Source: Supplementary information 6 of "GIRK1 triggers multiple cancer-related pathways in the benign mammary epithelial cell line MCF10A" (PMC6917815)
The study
The authors stably overexpress GIRK1, a potassium channel subunit, in two human mammary epithelial cell lines, benign MCF10A and malignant MCF7. They compare these cells with wild-type and eGFP-expressing controls for resting potential, gene expression, migration, wound healing, adhesion and proliferation.

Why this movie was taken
It is one of six example movies for the cell motility analysis, one for each line and condition. The file has no descriptive caption or label. By the order in which the text lists the movies it is probably the MCF7 eGFP control, but this is unsure; another line or condition, such as MCF7 or MCF10A wild type, is possible. It is a single transmitted-light view (it looks like phase contrast) of cells in a culture dish. The coloured marks and lines appear to be tracks of individually followed cells, a different colour helping to tell them apart; they are not fluorescence. Methods: 3 images per hour over 3 days. No clock or scale bar is visible.

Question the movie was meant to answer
How do individual cells of this line move over time, alone and in contact with neighbours, for comparison with the other lines?

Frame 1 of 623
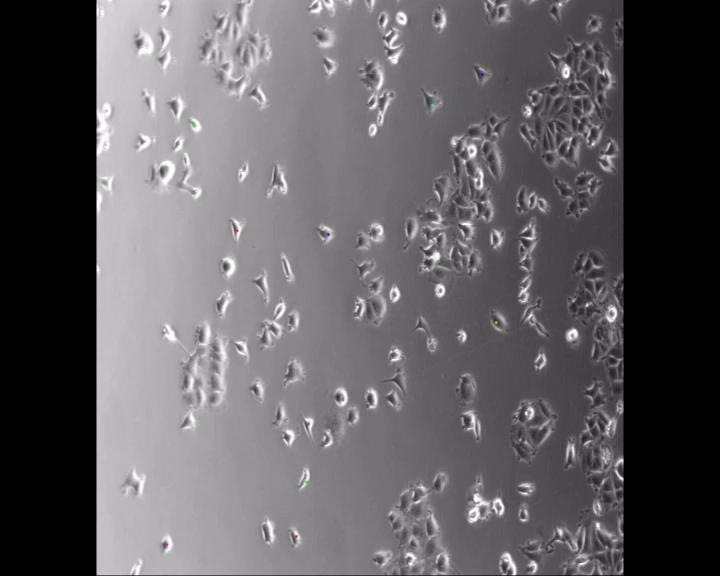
These human mammary epithelial cells (MCF7 or MCF10A; the file does not say which) are attached and growing at low density, partly as single cells and partly as cohesive islands. In other work, such epithelial cells crawl by pushing out actin-driven lamellipodia, gripping the substrate through integrins and retracting the rear with myosin. Where they meet, E-cadherin junctions can hold them together and restrain protrusion.

Both situations are present here. In the islands, polygonal or elongated cells lie flat against one another with narrow shared borders, while cells at the island edges send ruffled or pointed extensions onto bare dish. Many lone cells are triangular or spindle-shaped, a polarity suggesting they can migrate, though one frame cannot show movement. Scattered round, phase-bright cells are less spread; they could be entering mitosis, still attaching or dying, and only their later fate will tell.

The marked cells, about nine, all sit apart from the islands, so tracking starts with cells largely free of neighbours. The experiment asks how far and how persistently they move, and what contact changes. Its wider comparison tests whether extra GIRK1, a subunit of G-protein-gated potassium channels, alters motility, perhaps through membrane potential; this view cannot report voltage or channel activity.

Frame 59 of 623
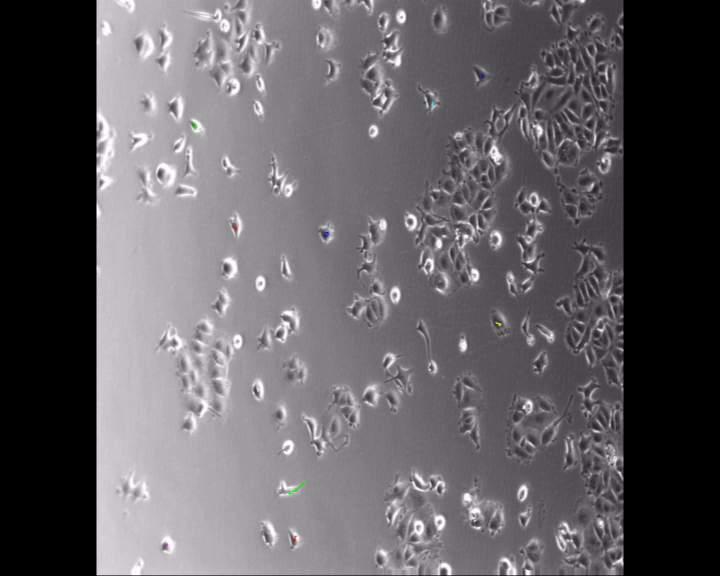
Most of the tracked lone cells keep reworking their edges without going far. Their short, folded tracks stay within about a cell body, so protrusion and retraction are not adding up to persistent travel. The exception is a spindle-shaped cell low in the field, which travels about its own length along a fairly straight path and then begins to bend away from it. It probably holds one dominant front for a time while its neighbours' protrusions compete.

Contact does not freeze the islands. Their cells change shape and exchange positions, and edge cells spread outward. Elongated cells now bridge the once-open gap between the two largest islands, probably by lamellipodial contact followed by cadherin adhesion.

Proliferation probably adds to this: a broad lone cell beside the mid-field singles has been replaced by a small cohesive cluster, and round cells appear and vanish within islands, as in mitosis. Several isolated round cells, however, stay round throughout, which argues against ordinary mitosis and favours poor adhesion or ill health.

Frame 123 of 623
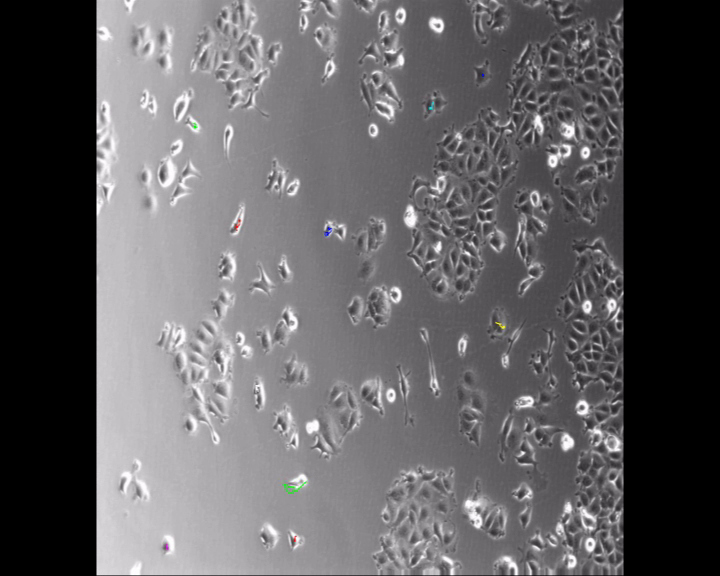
Division is now directly visible in two tracked lone cells, and in both it happens almost in place. The smaller upper cell pulls in its edges, rounds, pinches into a doublet and respreads as two adjoining cells within a few images. The mid-field cell rounds, briefly puts out processes again, then rounds a second time, becomes a doublet and yields two small spreading cells. This fits mitotic rounding, in which cells loosen adhesions and stiffen their cortex; the first, reversed rounding shows that rounding alone does not prove division. The left-centre tracked cell also rounds and re-elongates, but no sister can be told apart.

The spindle-shaped cell I singled out as persistent has doubled back to near its starting point, so its front was not stably polarised. The other tracked cells remain close to home.

Contact has different outcomes. The large lower island closes its gaps into a compact sheet, and the two largest islands join along a broader front, probably through maturing cadherin junctions. The ring-like cluster near the right-hand sheet instead loosens: cells round up, elongate and separate. Cohesion is therefore reversible here, probably where traction, division or cell loss exceeds junction strength.

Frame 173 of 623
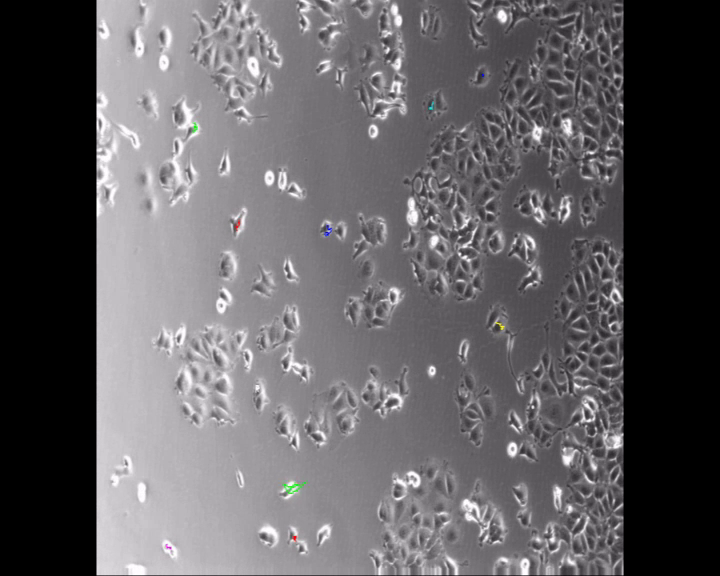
Tracked cells now round and divide, and the daughters mostly stay where they form. The low tracked cell rounds and splits into two attached cells. Beside them a round cell, absent shortly before, settles on bare dish and spreads, probably after drifting in. The lowest-left tracked cell, long poorly spread, rounds fully, pinches into two lobes and re-extends with two dark centres, so it too has probably divided. The tracked spindle-shaped cell rounds and passes through a two-lobed form, then re-elongates over its old path with one bright and one dark end; attached daughters or a single respreading cell would both fit.

Some elongated lone cells are drawn toward groups. One thin cell near the centre joins the small cluster beside it, while another slips toward the growing cluster in the gap before the right-hand sheet, its long rear process still reaching toward the tracked cell behind it. A third instead retracts and appears to end up small and round, as if its adhesions failed. New contacts probably gain cadherin adhesion, but not all are stable: one process briefly links the gap cluster to the right-hand sheet, then is lost, and the little upper-left-of-centre cluster separates into single cells.

Net travel by the tracked cells stays small, including the mid-field sisters, which remain side by side.

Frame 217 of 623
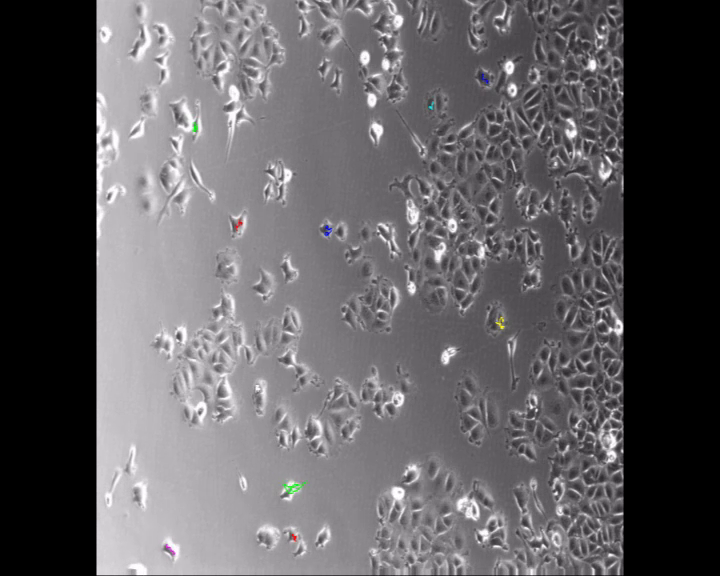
Some elongated cells now migrate directionally, and contact often ends the journey. A thin cell leaves the upper-middle cluster and crosses several cell lengths to the edge of the largest island, with a rounded front and a long, thin tail, as if rear adhesions release slowly. A teardrop-shaped lone cell likewise reaches the lower rim of the upper-left island. Probably one stable front drives each, and cadherin contact then anchors them. The long cell near the right-hand gap cluster, by contrast, parts from both the cluster and the tracked cell and remains alone, so its contacts did not mature.

Islands also coarsen: the largest joins a small neighbour on its right, and the lower-left island links to adjacent clusters. The three separated cells left of upper centre regroup as about five small ones after two of them round, which fits two divisions, whereas the mid-field cluster loosens.

The larger-sheet-side upper tracked cell rounds brightly, becomes a doublet and then two narrow bodies side by side before flattening, so it has probably divided, although the border between daughters is soon hard to see. One of the cells at the right-hand track also rounds and flattens again. The tracked cells still stay local, so they underrepresent the faster travellers.

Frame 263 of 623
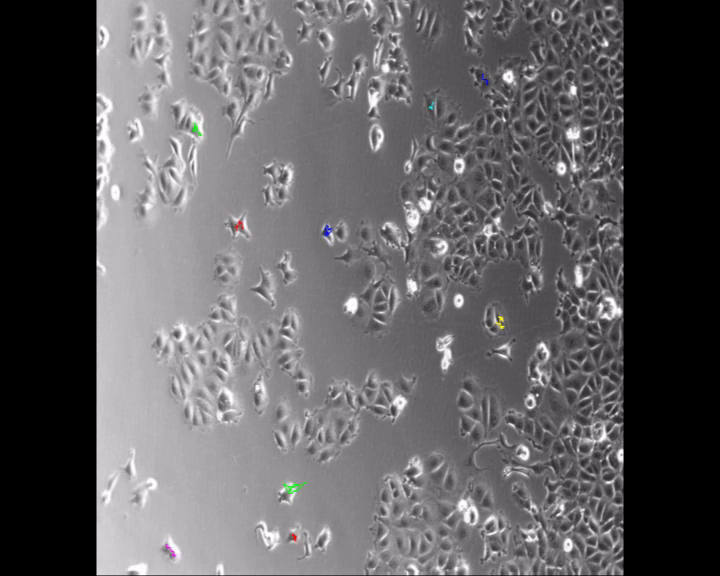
Leaving an island is reversible, and an elongated shape does not guarantee travel. A cell at the lower tip of the largest island stretches away behind a broad end, detaches and becomes long and thin. It then shortens and drops from view near the island edge, where a round, bright cell now sits, probably the same one, either entering mitosis or losing adhesion. The long cell beside the right-hand tracked cell pulls in its tail and turns star-shaped, so protrusions probably now compete instead of one front leading.

Division continues without good spreading: the poorly spread lone cell below them rounds, becomes a bright doublet and then two respreading cells.

Islands keep coarsening. The lower-left island closes its hole and fuses with neighbours, and the two clusters to its right join. The largest sheet advances to the two upper tracked cells. They barely move, so contact comes to them; what it does to their motility can now be followed.

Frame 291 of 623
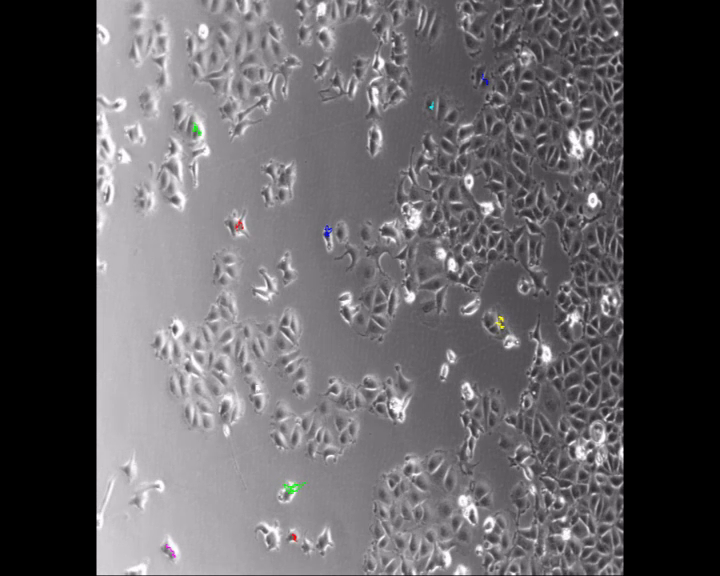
Rounding here mostly looks like a reversible loss of spreading, and loosely attached cells can still join neighbours. The round cell just off the largest island elongates again with no clear sister, favouring temporary adhesion loss over mitosis. The star-shaped cell rounds quickly, comes to lie against the right-hand tracked pair, stretches along it briefly, then rounds up again. This contact has not stabilised its spreading, probably because substrate grip and cell-cell adhesion are both weak.

From the poorly spread group to their left, a compact, bright cell breaks away and reaches the nearest cluster, covering about two cell lengths in three images, faster than the tracked cells have moved. It never flattens, so it may be drifting or rolling on weak adhesions as much as crawling.

The small flat cluster below them contracts into bright, rounded cells, then partly respreads with a chain reaching toward the lower island, as the long arched cell beneath is lost. Division may contribute, but sisters cannot be followed.

The two upper tracked cells, now at the sheet edge, stay almost still, as they did before contact, so contact cannot be credited with stopping them.

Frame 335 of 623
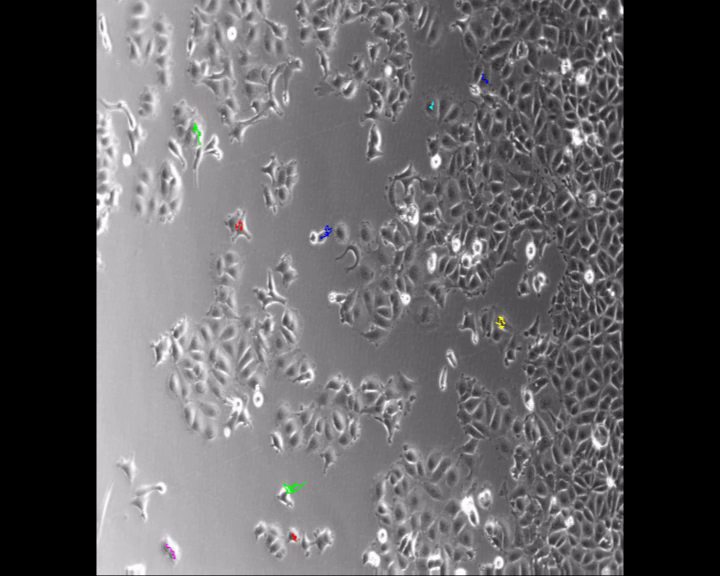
Contact and respreading are now building sheet faster than rounding takes it apart. The largest island closes an internal gap, and the rounded cells and chain below the right-hand tracked pair flatten into a compact polygonal patch, so their contraction was temporary. The round cell touching that pair is replaced by flatter cells, and another joins on the other side. This weakens my view that contact there could not support spreading; adhesion may simply mature slowly.

Within the sheet, many bright round cells appear briefly, some as close pairs, then give way to flat cells, which fits mitosis. A clump at the island's left edge stays bright throughout, so it is more likely dying or loosely attached. Low in the field, the separate small cells become a nearly continuous row, probably through division plus spreading.

One mid-field tracked sister begins to leave its flat neighbour. It narrows to a thin rod, then pushes out a bright, rounded leading end with a darker body trailing behind, as if one side has won control of the front while the cell grips the dish only weakly. The other tracked cells stay local, including the two at the sheet edge.

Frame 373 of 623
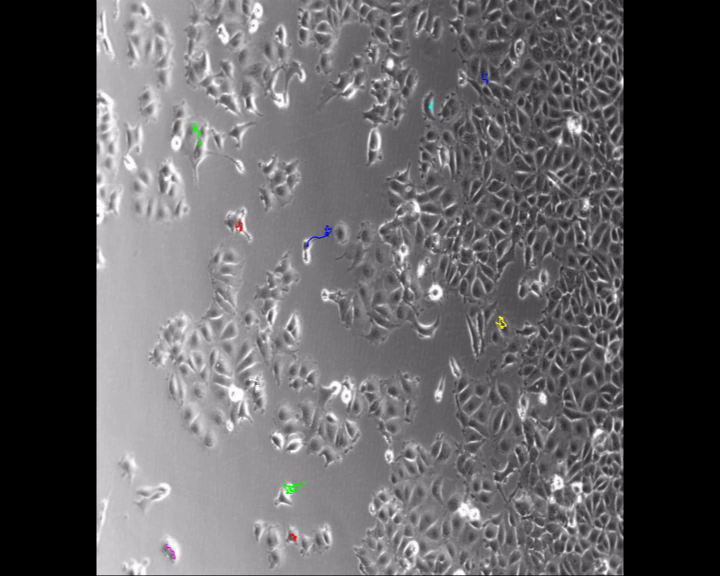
One mid-field tracked sister has left its home range: beyond its flat, stationary sister it stretches into a narrow cell with a bright leading end and travels a few cell widths away along one curved path. Only one body is distinct, so a single polarised cell fits best, with one front winning and weak adhesion allowing the rear to follow. Release from its sister may have helped, but one cell cannot show that.

Edge cells respond to free space differently. A broad, flat cell at the central island's lower rim becomes a crescent and stays put, and cells beside the right-hand tracked one stretch into parallel spindles while that cell remains local. Shape change again does not guarantee travel. The smaller upper tracked cell also narrows to a crescent, while its sister from the earlier division rounds, pinches into a doublet and flattens again with two dark nuclei, so that lineage divides a second time at the sheet edge.

Islands keep joining. Star-shaped cells link into a chain running into the lower-left island, and the polygonal patch fuses more fully with the lower island and the right-hand sheet. Bright cells clump along that last seam, then mostly disappear, by respreading, division or loss.

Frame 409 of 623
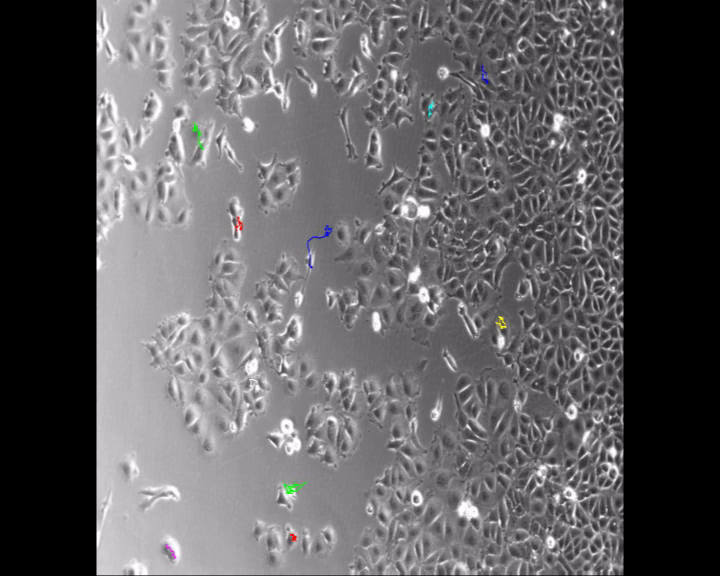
The mid-field sister that left home has lost its compact form. It advances about another cell length, then its track stops while the bright front pulls away on a thin strand. Either its front is pulling away from a rear that will not release, or two daughters remain tethered; the outline cannot decide. Another slender cell draws out of the upper-middle cluster into the open gap, so islands still shed cells as they merge.

Two tracked cells show probable division. The smaller one at the largest sheet's edge rounds, passes through a doublet and respreads, although a second daughter is not cleanly outlined. At the left-centre track two bodies are already distinguishable; one rounds, then lengthens until the group is a column of bodies end to end. Within the sheet, a bright doublet gives way to small darker cells, again fitting division. The bright clump at the island's left margin now becomes a large ring that stays rounded while neighbours respread, so ordinary mitosis is unlikely; it may be vacuolated, engulfing a neighbour or dying.

The right-hand tracked cell stays put as the paired spindles beside it give way to one shorter rod, and the gap above it narrows.

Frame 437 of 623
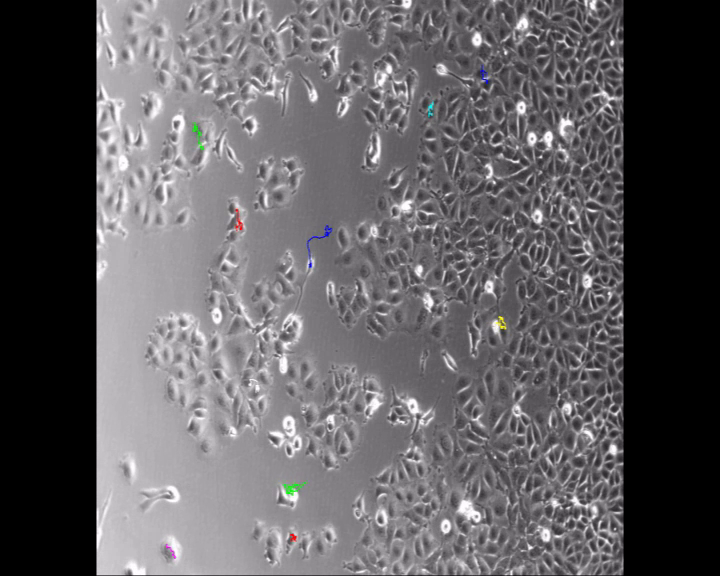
The departed mid-field sister now looks like a cell stretched between two anchors. Its trailing body stays put while the other end reaches the rim of the lower-left island, and the strand between them lengthens without breaking. Contact there probably gives one end a firm hold while the rear stays attached, although tethered daughters remain possible.

Cohesion is being lost in some places and gained in others. The column bridging the lower-middle cluster and the right-hand sheet rounds up and contracts into a spiky group, opening a gap, so traction has probably exceeded adhesion. The slender cell in the upper gap first stretches further, then shortens and is drawn back to its cluster. By contrast, the left-centre tracked group flattens into about three bodies in a row and meets the island below, which strengthens the case for division there.

The island-margin ring surrounds a bright, compact body, which then shifts to one side as a bright cap while the oval outline remains. A cell inside another, or a dying cell held by its neighbours, fits this better than mitosis. Most other tracked cells still barely move.

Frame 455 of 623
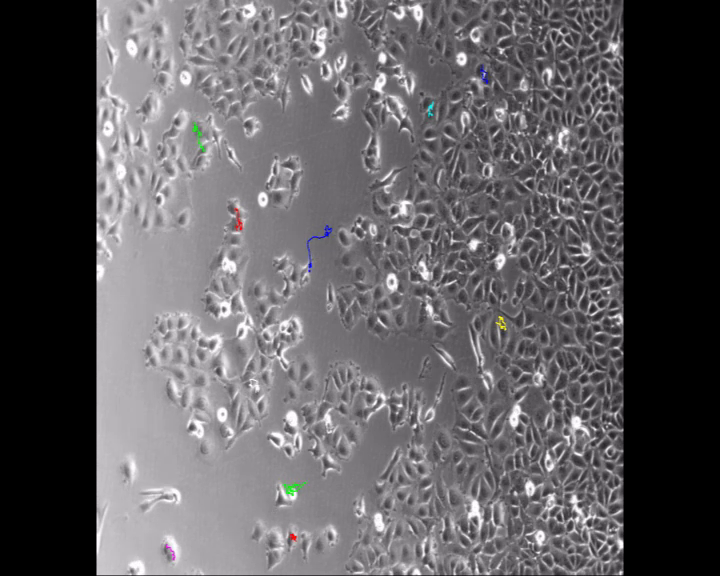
The stretched mid-field sister loses its bridge abruptly. The strand thins, then breaks between one image and the next: the near part pulls back to the tracked body and the far part fades toward the lower-left island. The far body stays in the island rim and the tracked body lives on, so this was a separation into two pieces, either tethered daughters or a cell that left a fragment behind. The tracked body then flattens against the small group just above that island, having hardly advanced.

Traction and adhesion are being rebalanced elsewhere too. The contracted spiky group respreads into a column continuous with the lower-middle cluster, while a slender cell stretches free beside it. At the largest sheet's edge, the long-tailed cell near the upper tracked cell draws its body back to the sheet and rounds.

Division adds cells without much travel. Two neighbouring round cells within the sheet become bright doublets, then small flat cells. In the isolated upper cluster, a rounded cell becomes a doublet, then slender cells, probably daughters, line that edge while another cell rounds beside them. The remaining tracked cells stay local.

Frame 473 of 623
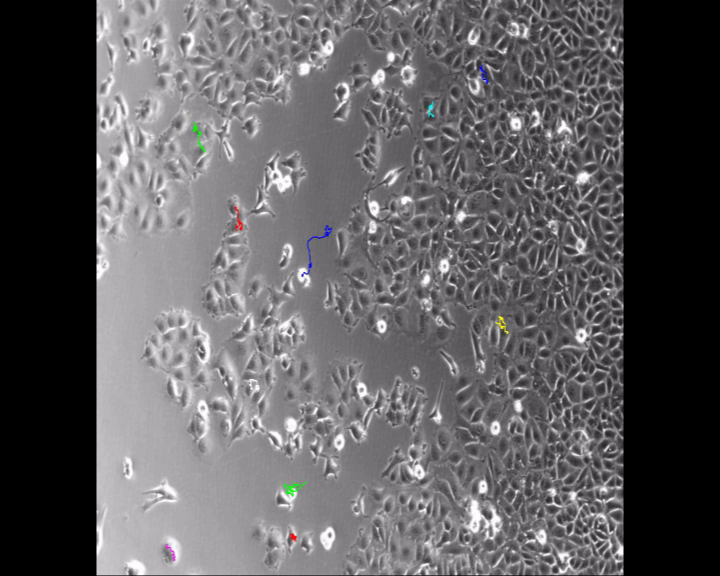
The departed mid-field sister keeps no lasting hold on the neighbours it met. The small group it lay against comes apart: the tracked cell rounds up bright at its rim after advancing only slightly, and another compact cell lies apart beside it. Both junctions and substrate grip have therefore weakened.

Division shows a clearer sequence. Left of the right-hand sheet's dense interior, a round cell becomes an end-to-end doublet and then gives way to flat cells, as expected when daughters respread. In the isolated upper cluster, the second rounded cell splits and a third rounds and becomes a doublet, so several neighbours divide one after another. The lone cell at lower left and one beside the low cluster also round up, probably dividing, as does a cell at the track inside the largest sheet, whose outcome is lost among its neighbours.

Cells at free edges keep reversing shape. The spindle below the right-hand tracked cell shortens, then re-elongates, while that cell stays local. Loose cells between the two upper islands clear from the gap, some probably pulled into the left island. A bright clump low in the sheet grows instead of respreading, suggesting poor adhesion or death.

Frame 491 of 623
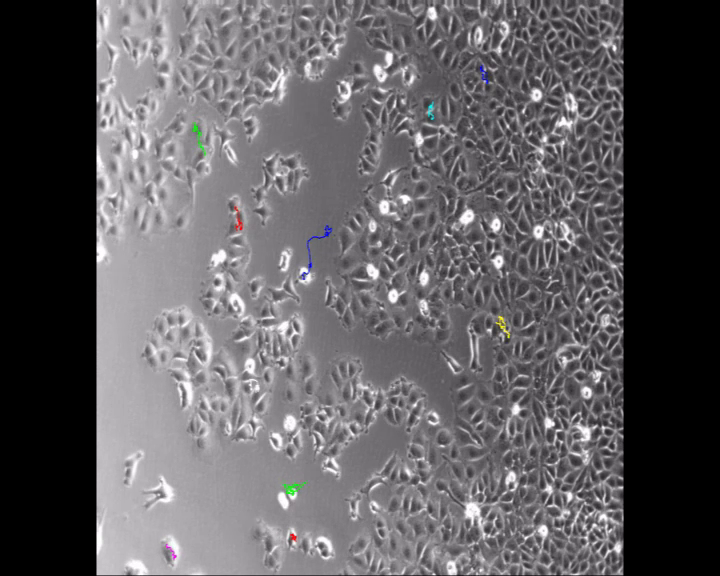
The right-hand tracked pair divides nearly in unison without leaving the sheet. First one of the two long, flat cells rounds, then the other; each becomes a doublet, and by the end several narrow cells with small dark nuclei lie where the pair had been, while the track hardly lengthens. Their close timing would suit sister cells with matched cycles, though that is a guess.

Several cells round almost together in the column below the left-centre tracked cells, probably entering mitosis. Low in the field, the triangular cell beside a tracked, bright rounded body pulls in its processes, rounds and lengthens; division is possible but no second cell can yet be seen. The departed mid-field sister stays round and nearly stationary, so its grip remains weak, while the compact cell close to it rounds and becomes a doublet.

Adhesion recovers nearby: the loosened cluster above it flattens into a compact group, and the lower-middle cluster smooths into a more continuous sheet. Beside that, the slender cell shortens and is lost, with a round cell left nearby. The low clump in the right-hand sheet condenses to one bright mass, favouring death or detachment over respreading.

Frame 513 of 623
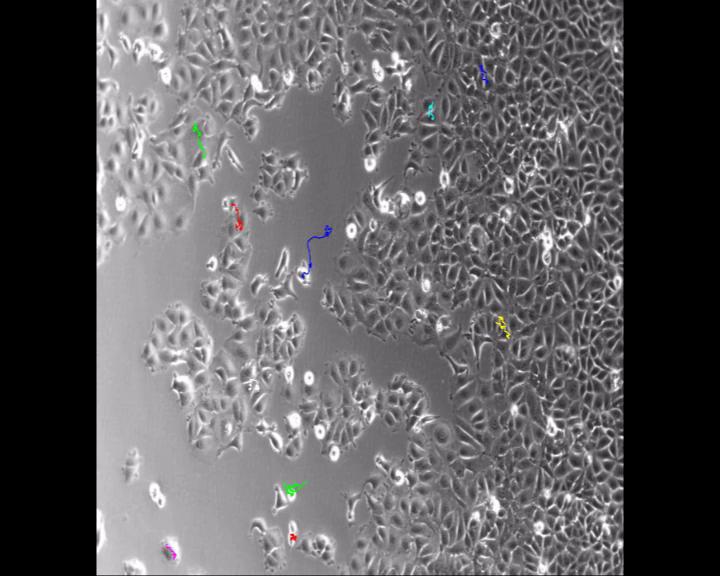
Division without much travel is now more convincing. The lowest tracked cell, which had stayed spread since its earlier division, rounds, becomes an end-to-end doublet and separates into two elongated bodies at the track. By contrast, the triangular cell above it that had rounded simply spreads again to its former shape beside the unchanged bright body, with no second cell, so that rounding looks like a temporary loss of spreading. To its left, an untracked star-shaped cell gradually withdraws its processes and brightens, possibly entering division.

Most of the nearly synchronous round cells in the column below the left-centre tracked pair have flattened into compact groups, supporting my mitosis reading. In the largest sheet, several bright cells likewise disappear among small, tightly packed cells, so division probably raises density where neighbours limit spreading. Bright clumps that form later in its dense interior could be dividing or crowded out; their fate is not yet clear.

Adhesion remains uneven. A spindle below the right-hand tracked cell broadens against the sheet, while the departed sister barely moves or spreads. The low bright mass in the right-hand sheet breaks up or moves away, still favouring death or detachment.

